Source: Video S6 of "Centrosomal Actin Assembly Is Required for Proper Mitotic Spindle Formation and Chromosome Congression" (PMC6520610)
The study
The authors film actin, microtubules and chromosomes in living mammalian cells entering mitosis, and add inhibitors of actin nucleators to test whether actin assembly matters for building the spindle and arranging chromosomes.

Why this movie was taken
It belongs to a set of NIH 3T3 mouse fibroblast movies with the same labels and different treatments. File order points to the solvent control, DMSO added at time 0. The frames do not name the treatment, so CK-666 (Arp2/3 complex inhibitor, Video S7) or SMIFH2 (formin inhibitor, Video S8) cannot be fully excluded. Three panels show the same field by confocal microscopy: left, endogenous actin (sAC-GFP, an anti-actin nanobody that enters cytoplasm and nucleus, green); middle, microtubules (mCherry-β-tubulin, red); right, DNA (SiR-DNA, magenta). The printed clock runs from -300 s to 300 s; 41 frames, so about 15 s apart if evenly spaced. Scale bar 5 µm.

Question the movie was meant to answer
How do actin, microtubules and chromosomes change in a cell entering mitosis, before and after the treatment is added at time 0?

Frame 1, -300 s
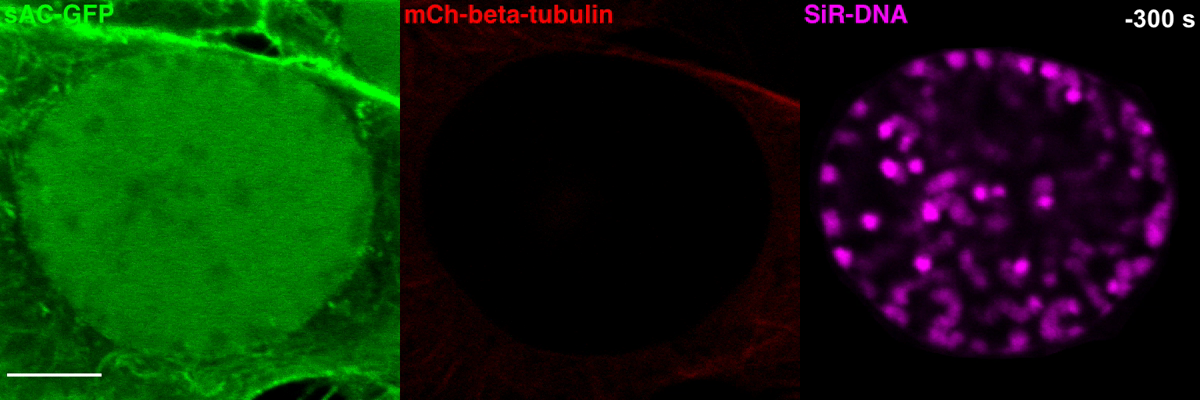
This NIH 3T3 fibroblast is probably in prophase: its chromosomes are condensing inside a nucleus that is still closed. SiR-DNA, a Hoechst-based dye that favours AT-rich DNA, shows short curved rods, many tipped by a bright spot. These spots are probably pericentromeric satellite heterochromatin, which lies near one end of mouse chromosomes. Many rods line the nuclear rim, consistent with chromatin still tethered to the envelope, and the interior is comparatively sparse.

The envelope still works as a barrier, since mCherry-β-tubulin is sharply excluded from the nucleus and forms only a fine cytoplasmic network, with a bundle along one cell edge. No centrosome or aster is clear in this plane. The actin nanobody fills the nucleus evenly, with small gaps probably left by dense chromatin. This haze shows no obvious filaments and may include unbound probe as well as actin monomers. Filaments are conspicuous in the cytoplasm and in a thick band along the cell edge.

Normally the envelope next breaks down, tubulin floods in, and centrosomal microtubules capture kinetochores and gather the chromosomes. The experiment asks whether actin assembled around the centrosomes helps this process. Everything before time 0 is the cell's own untreated baseline.

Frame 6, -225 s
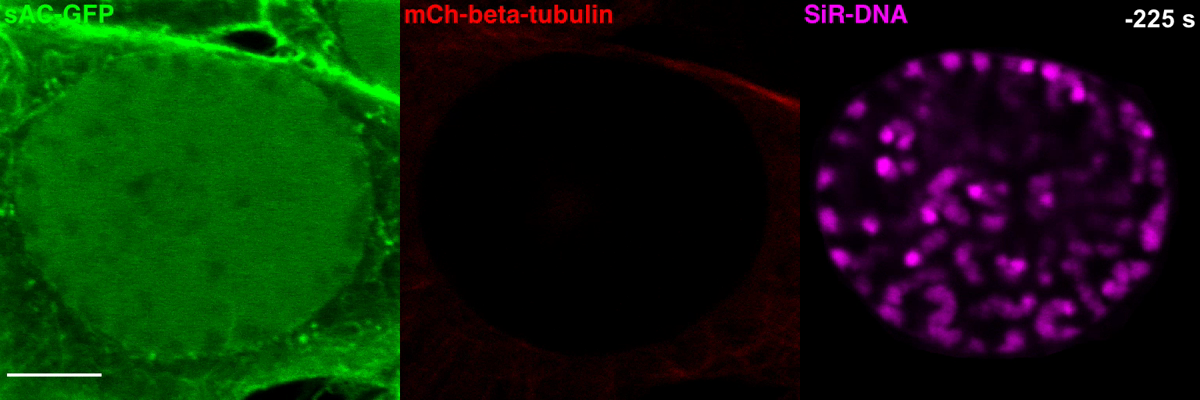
The cell stays in prophase with its envelope intact: over these 75 s tubulin remains sharply shut out of the nucleus. Most chromosomes keep their places, including those on the rim, so they are probably still tethered and no spindle forces are gathering them yet. Some rods look slightly better resolved, consistent with continuing condensation, though small focus changes could do the same.

The nucleus loses about a fifth of its actin-nanobody haze, evenly across its area. Bleaching alone is an uncertain explanation, because the probe in the cytoplasm and in a neighbouring cell hardly fades, although a closed nuclear pool would be replenished less. Net loss of the probe, with or without bound actin, is therefore a real possibility; it could leave while the envelope still excludes the larger tubulin dimer. Almost no filaments form in the haze, apart from one short, faint streak near the margin at -240 and -225 s. Around the nucleus, cytoplasmic actin keeps rearranging: small puncta are more conspicuous along the rim, possibly short-lived actin patches on membranes, while the thick edge band persists.

A faint tubulin glow also persists within the nuclear outline in both frames. It may be out-of-focus light from a centrosome above or below the nucleus, but no aster is resolved.

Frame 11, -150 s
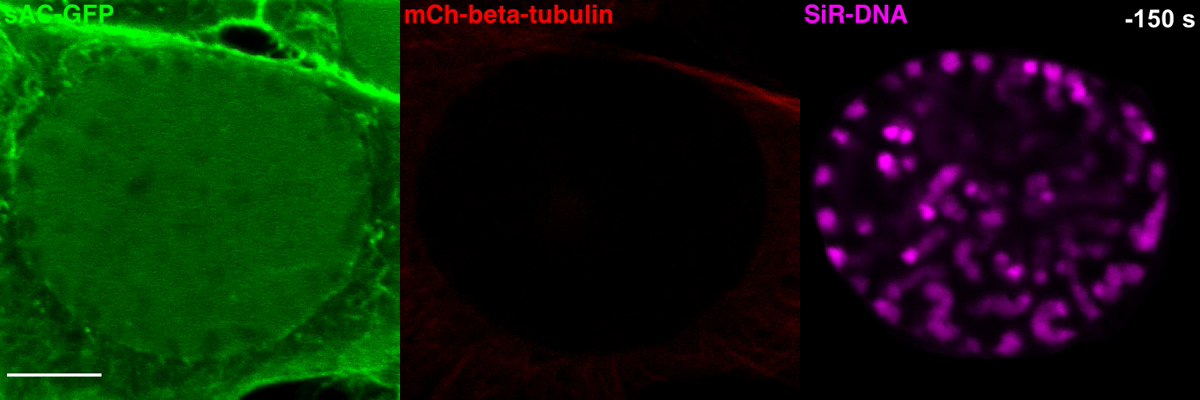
The cell stays in late prophase with a nearly complete nuclear barrier: a trace of tubulin, about 5% of the cytoplasmic level, is first detectable throughout the nucleus at -165 to -150 s, yet the outline stays sharp. Leakage may therefore be starting. The chromosomes hold their places, including the row on the rim. Since no rim chromosome has moved inward, spindle microtubules have probably not yet reached them.

The clearest activity is in the cytoplasm, where actin beside one flank of the nucleus shifts among puncta, arcs and small loops within about 15 s. Such speed suggests short-lived filaments being assembled and dismantled, perhaps on organelles or membrane folds, though structures drifting through the focal plane would look similar. The thick edge band stays put, as a more stable bundle would.

Inside the nucleus, the actin haze keeps fading, to about two-thirds of its starting level, while the cytoplasm and a neighbouring cell change little; net loss of probe from the nucleus is as plausible as bleaching. At most a few faint, short streaks appear in the haze. Its gaps along the rim and near the centre match SiR-DNA-bright chromosomes, supporting the earlier idea that compact chromatin excludes the probe. The faint tubulin glow within the nuclear outline persists but still resolves no aster.

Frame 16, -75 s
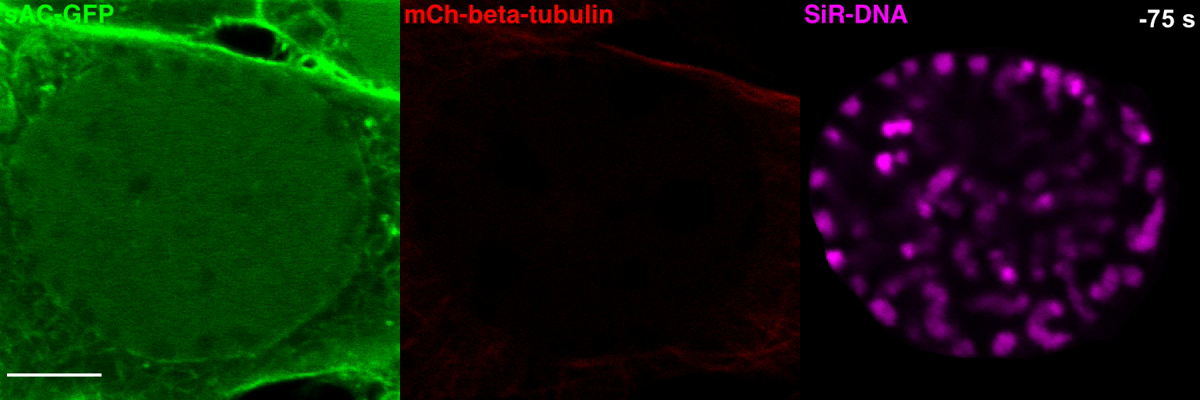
The cell is starting nuclear envelope breakdown, the step into prometaphase. mCherry-β-tubulin seeps into the nucleus steadily from -135 s, reaching about a quarter of the cytoplasmic level by -75 s, so the sharp dark outline fades to a dim haze. Tubulin dimers are normally kept out, so the barrier is leaking. In other mammalian cells, pore disassembly permeabilises the envelope before membranes tear widely; a rise on all sides at once fits this, but cannot locate the leak.

The filling is not quite even: several rounded areas stay tubulin-poor, two of them clear by -90 s. They lie among the chromosomes, and the actin probe enters them, so they may be nucleoli too dense for tubulin.

The chromosomes still mark out the nucleus, with the rim row nearly in place. Barrier loss therefore precedes any visible gathering, and no microtubules are resolved among the chromosomes yet.

The actin nanobody shows faint thin strands inside the nucleus at -135 and -120 s and a clearer one at -90 s, gone by -75 s: probably brief filaments, each seen in a single frame. A thin actin line now follows part of the nuclear margin, possibly filaments on the remaining envelope. No centrosomal actin or aster is clear in this plane. All this precedes treatment, so the breakdown is not caused by it.

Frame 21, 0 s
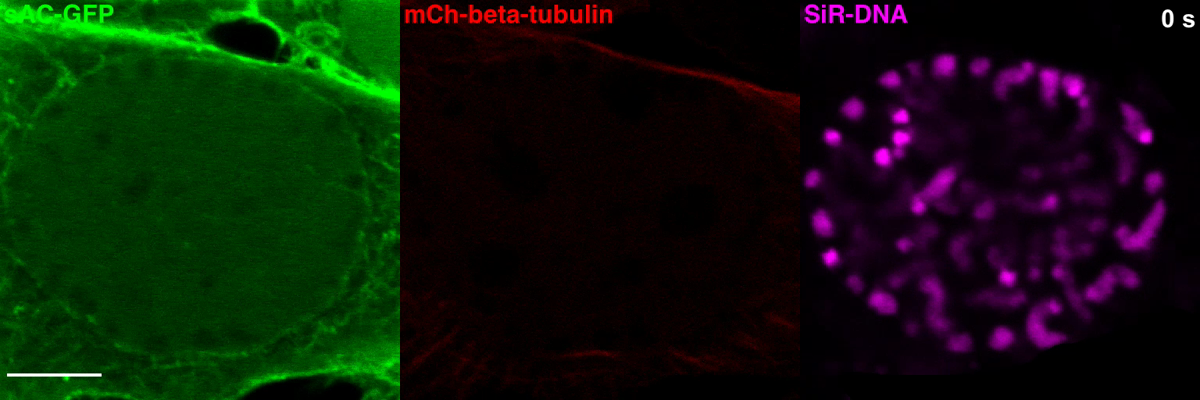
The nuclear envelope keeps losing its barrier function: mCherry-β-tubulin inside doubles over these 75 s, to about half the cytoplasmic level, and the old nuclear outline becomes hard to find. That rise despite repeated exposure supports real influx. Five rounded areas, about 2-3 µm across, still hold only a fifth or so of the tubulin around them. The actin probe fills them as well as their surroundings and most show no excess of DNA, so they may be nucleolar remnants that exclude tubulin, though nothing here labels nucleoli.

A thin actin line now traces more of the former nuclear margin, just outside the outermost chromosomes, and on one flank the shifting puncta give way to branched strands by 0 s. Filaments may be assembling along envelope or nearby ER membranes. Another faint intranuclear strand appears at -15 s and is gone by 0 s, which strengthens the idea of brief filaments.

Chromosomes mostly hold their rim positions, with only a small local rearrangement in one bright cluster, so residual envelope or lamina probably still supports their layout. No spindle is resolved. Treatment begins only now, so all this remains baseline.

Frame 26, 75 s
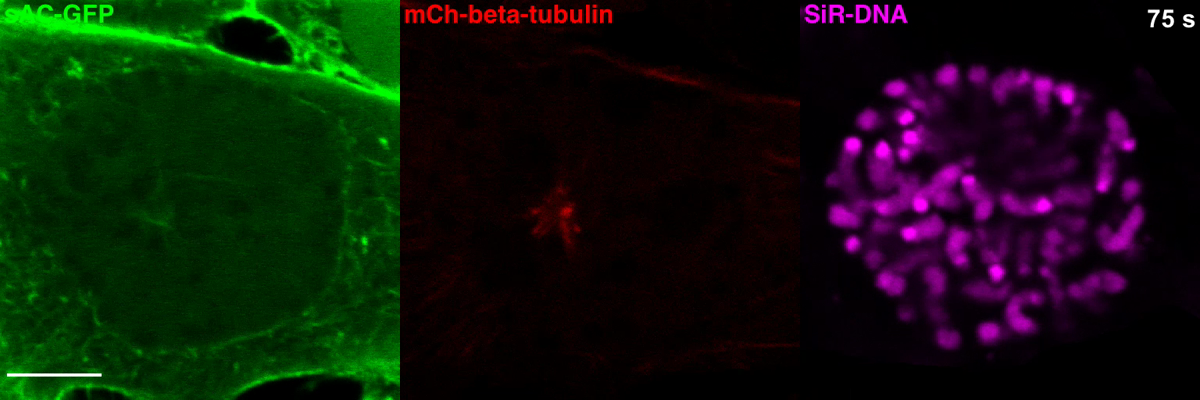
The cell is now in prometaphase, with a centrosome nucleating microtubules among the chromosomes. mCherry-β-tubulin shows a small spot within the former nuclear area at about 30 s, which becomes a bright aster of short radial fibres by 60-75 s. It appears where the faint glow lay, so the centrosome probably sat above or below the nucleus and came into plane as the envelope gave way. Meanwhile microtubules near the cell edge fade. In HeLa cells, peripheral microtubules are lost when tubulin is diluted by nuclear opening (PMC5778756); that could act here alongside uptake by the aster.

The chromosome set begins to contract from about 15-30 s, and the actin line on the old nuclear margin moves inward with it, staying just outside the outermost chromosomes, by roughly 1 µm on the flanks by 75 s. This resembles the actomyosin network on envelope remnants that, in human cells, contracts soon after breakdown and gathers chromosomes largely without microtubules (PMC6634967). Myosin is unlabelled here, so that mechanism is only probable, and focal shift may add to the number of rods seen.

Actin filaments also appear at the aster: a faint star of nanobody-labelled strands overlaps it by 60-75 s. This is the first clear centrosomal actin here, though its nucleator is not shown. The treatment's effect cannot be separated from normal progression.

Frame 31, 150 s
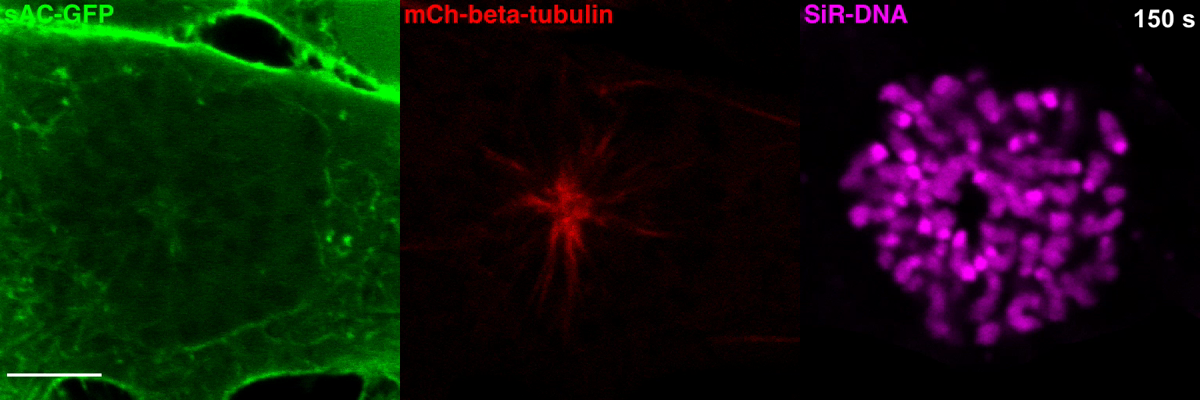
The centrosome is now building a large radial microtubule array and the chromosomes are gathering around it, as in early prometaphase. Aster fibres lengthen from roughly 2 to 5 µm and reach well into the chromosome mass. A chromosome-free slit at the aster's centre, evident from 90-105 s, grows to about 2 by 3.5 µm, and the sparse region beside it fills with rods. Several bright, probably pericentromeric, ends come to face the hole, which fits kinetochores being drawn poleward while chromosome arms are pushed outward. Kinetochores are unlabelled, however, and chromosomes entering from other planes could contribute. Only one pole is visible; the second centrosome may lie out of plane.

The actin line on the old nuclear margin keeps closing in with the outermost chromosomes, by up to about 1 µm more on one flank, so an envelope-remnant network may still be helping to gather them. The rounded tubulin-poor areas largely fill in by about 135 s, as expected if nucleolar remnants were dissolving.

Centrosomal actin is strongest at about 105-120 s, then its strands soften somewhat, yet at 150 s the pole still holds clearly more actin than its surroundings. Since actin assembled after time 0, the treatment has not blocked it outright, which fits the DMSO control without proving it.

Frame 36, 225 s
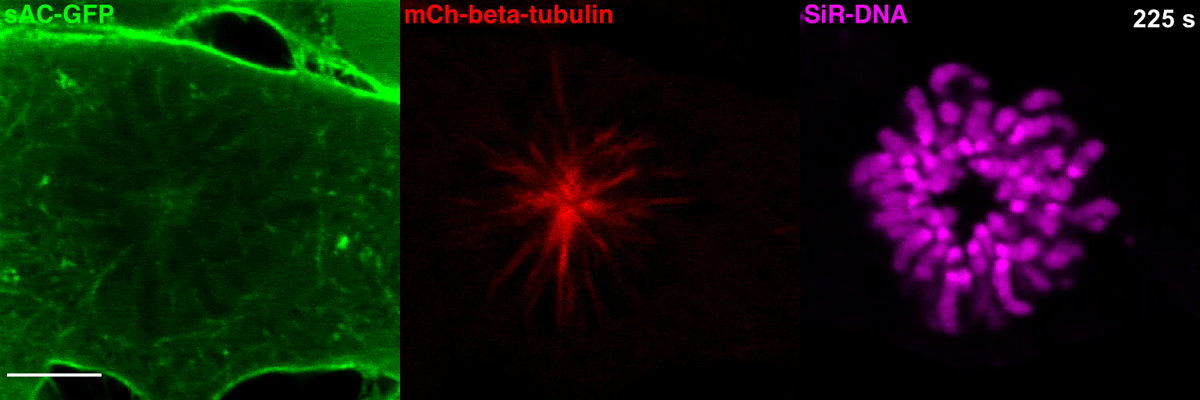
The cell is arranging its chromosomes into a prometaphase rosette around the visible pole. The chromosome-free slit rounds up to about 3 by 3.5 µm, mostly by 195-210 s, and rods turn radial, with many bright ends facing inward. Since mouse centromeres lie beside this bright heterochromatin, kinetochores are probably drawn toward the pole while arms are pushed outward. One outlying chromosome supports this: it lags until 210 s, then moves inward by about 2 µm within 15 s, bright end leading. Dynein-driven transport along a captured microtubule is a likely but untested mechanism; in HeLa cells dynein drives rapid poleward motion during rosette formation (PMC5832872).

The aster becomes denser and more evenly radial, while the last edge microtubules fade, consistent with continued tubulin redistribution. A second pole remains unseen; this may be a spindle viewed end-on.

Actin persists at the pole, and from about 165 s thin actin strands reach outward between the chromosomes, several lying along microtubule bundles. Part of this radial pattern may simply reflect chromosome arms excluding the probe. The actin line on the old nuclear margin breaks into fragments after about 195 s, so the remnant network is probably dispersing. The continued gathering still fits DMSO without proving it.

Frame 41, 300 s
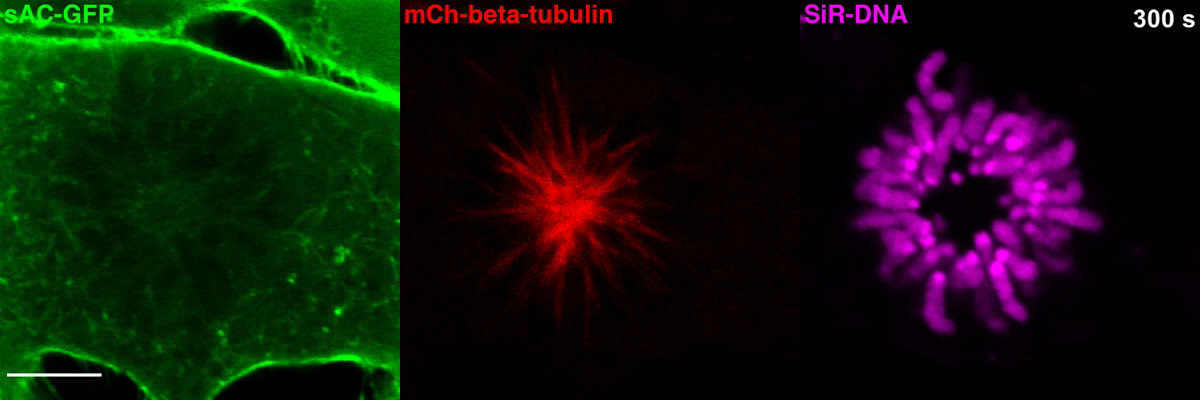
The cell remains in prometaphase, refining its rosette without reaching a clear metaphase plate. The chromosome-free hole widens further, from about 3 to 4 µm, and more rods point radially with bright, probably pericentromeric, ends inward. This fits kinetochores held around a dense microtubule core while polar ejection forces, possibly from chromokinesins, push arms outward. One hooked chromosome slides outward by almost 1 µm, mostly by 270 s, while some arms on another flank draw in, so the forces differ between chromosomes. Small bright dots at the hole's edge from about 255 s are probably heterochromatic ends of chromosomes tilted out of plane.

The aster gains fibres and its bright core broadens, consistent with continued nucleation or a focal plane shifting along an end-on spindle; no second pole appears.

Actin strands still cross the pole at 255 s, then blur, leaving by 300 s a diffuse haze that is about a third brighter than its surroundings, while dark spokes match excluding chromosome arms. Resolved filaments at the centrosome have thus waned as microtubules became dominant, though some actin or probe remains there. Assembly and gathering after time 0 fit DMSO, but without a comparison cell cannot show that actin drives them.

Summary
This fibroblast passes from late prophase into a prometaphase rosette in ten minutes. Tubulin is excluded until about -165 s, when a trace appears inside; from -135 s mCherry-β-tubulin seeps in steadily, while condensing chromosomes stay along the nuclear rim, so the barrier fails before they visibly gather. The nuclear actin-probe haze fades well before this, while the cytoplasm and a neighbouring cell hardly fade, so net loss of probe is plausible. From about 15-30 s the chromosome set contracts together with an actin line on the old nuclear margin. Around 30-75 s a centrosome comes into view as an aster, probably from above or below the nucleus, with actin strands at the same site. Actin strands there are strongest at about 105-120 s and soften later, though a diffuse excess remains at 300 s. Edge microtubules fade, consistent with tubulin dilution and redistribution.

The chromosome mass shrinks from about 18 to 13 µm across and opens a hole that reaches just over 4 µm by 300 s. Bright, probably pericentromeric, ends face inward and arms outward. Such a rosette is expected when kinetochores are held near spindle microtubules while polar ejection forces push on arms. Only one pole is seen, so the spindle may be viewed end-on, and no clear metaphase plate forms.

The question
The movie answers this partly. It shows the order well: tubulin is excluded (-300 s), leaks in (-150 to 0 s), the actin-lined margin and chromosomes draw inward (15-150 s), actin and microtubules appear together at the centrosome (60-120 s), and chromosomes form a rosette around a growing aster (150, 300 s). Baseline and treatment periods cover different mitotic stages, so before-and-after differences cannot be assigned to the treatment. Actin assembly and rosette formation after time 0 are compatible with a DMSO control, but partial inhibition could look similar. In the companion movie that file order makes CK-666, chromosomes stay scattered for over 10 min after tubulin entry, whereas in the next one they gather; this favours normal progression here, but it is one cell each. One cell in one plane cannot show whether actin is needed; that requires matched inhibitor cells and quantification.

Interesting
1. Five rounded areas, 2-3 µm across, stay tubulin-poor as the nucleus fills, yet admit the actin probe; most fill in between about 60 and 135 s. They may be dissolving nucleoli that tubulin cannot enter (moderate confidence). Co-imaging fibrillarin or nucleophosmin would test this.

2. The actin line on the nuclear margin, conspicuous from about -75 s, moves inward by about 2 µm on one flank between 0 and 150 s, with the outermost chromosomes just inside it, then fragments. In human cells an actomyosin network on envelope remnants contracts after breakdown and reduces chromosome scattering largely without microtubules (PMC6634967). The co-movement is convincing; contraction as its cause is untested. Myosin II imaging, blebbistatin or disrupting LINC complexes would test it, and adding CK-666 or SMIFH2 before breakdown would test its nucleator.

3. Gaps beside the cell widen between -300 and 300 s, one crossed by actin-rich strands, while the thick cortical band stays. Early mitotic retraction, leaving retraction fibres or strained contacts, is possible (low to moderate confidence), but a moving neighbour or focal drift could also open gaps. Three-dimensional imaging with membrane and adhesion markers, with and without ROCK inhibition, would distinguish these.

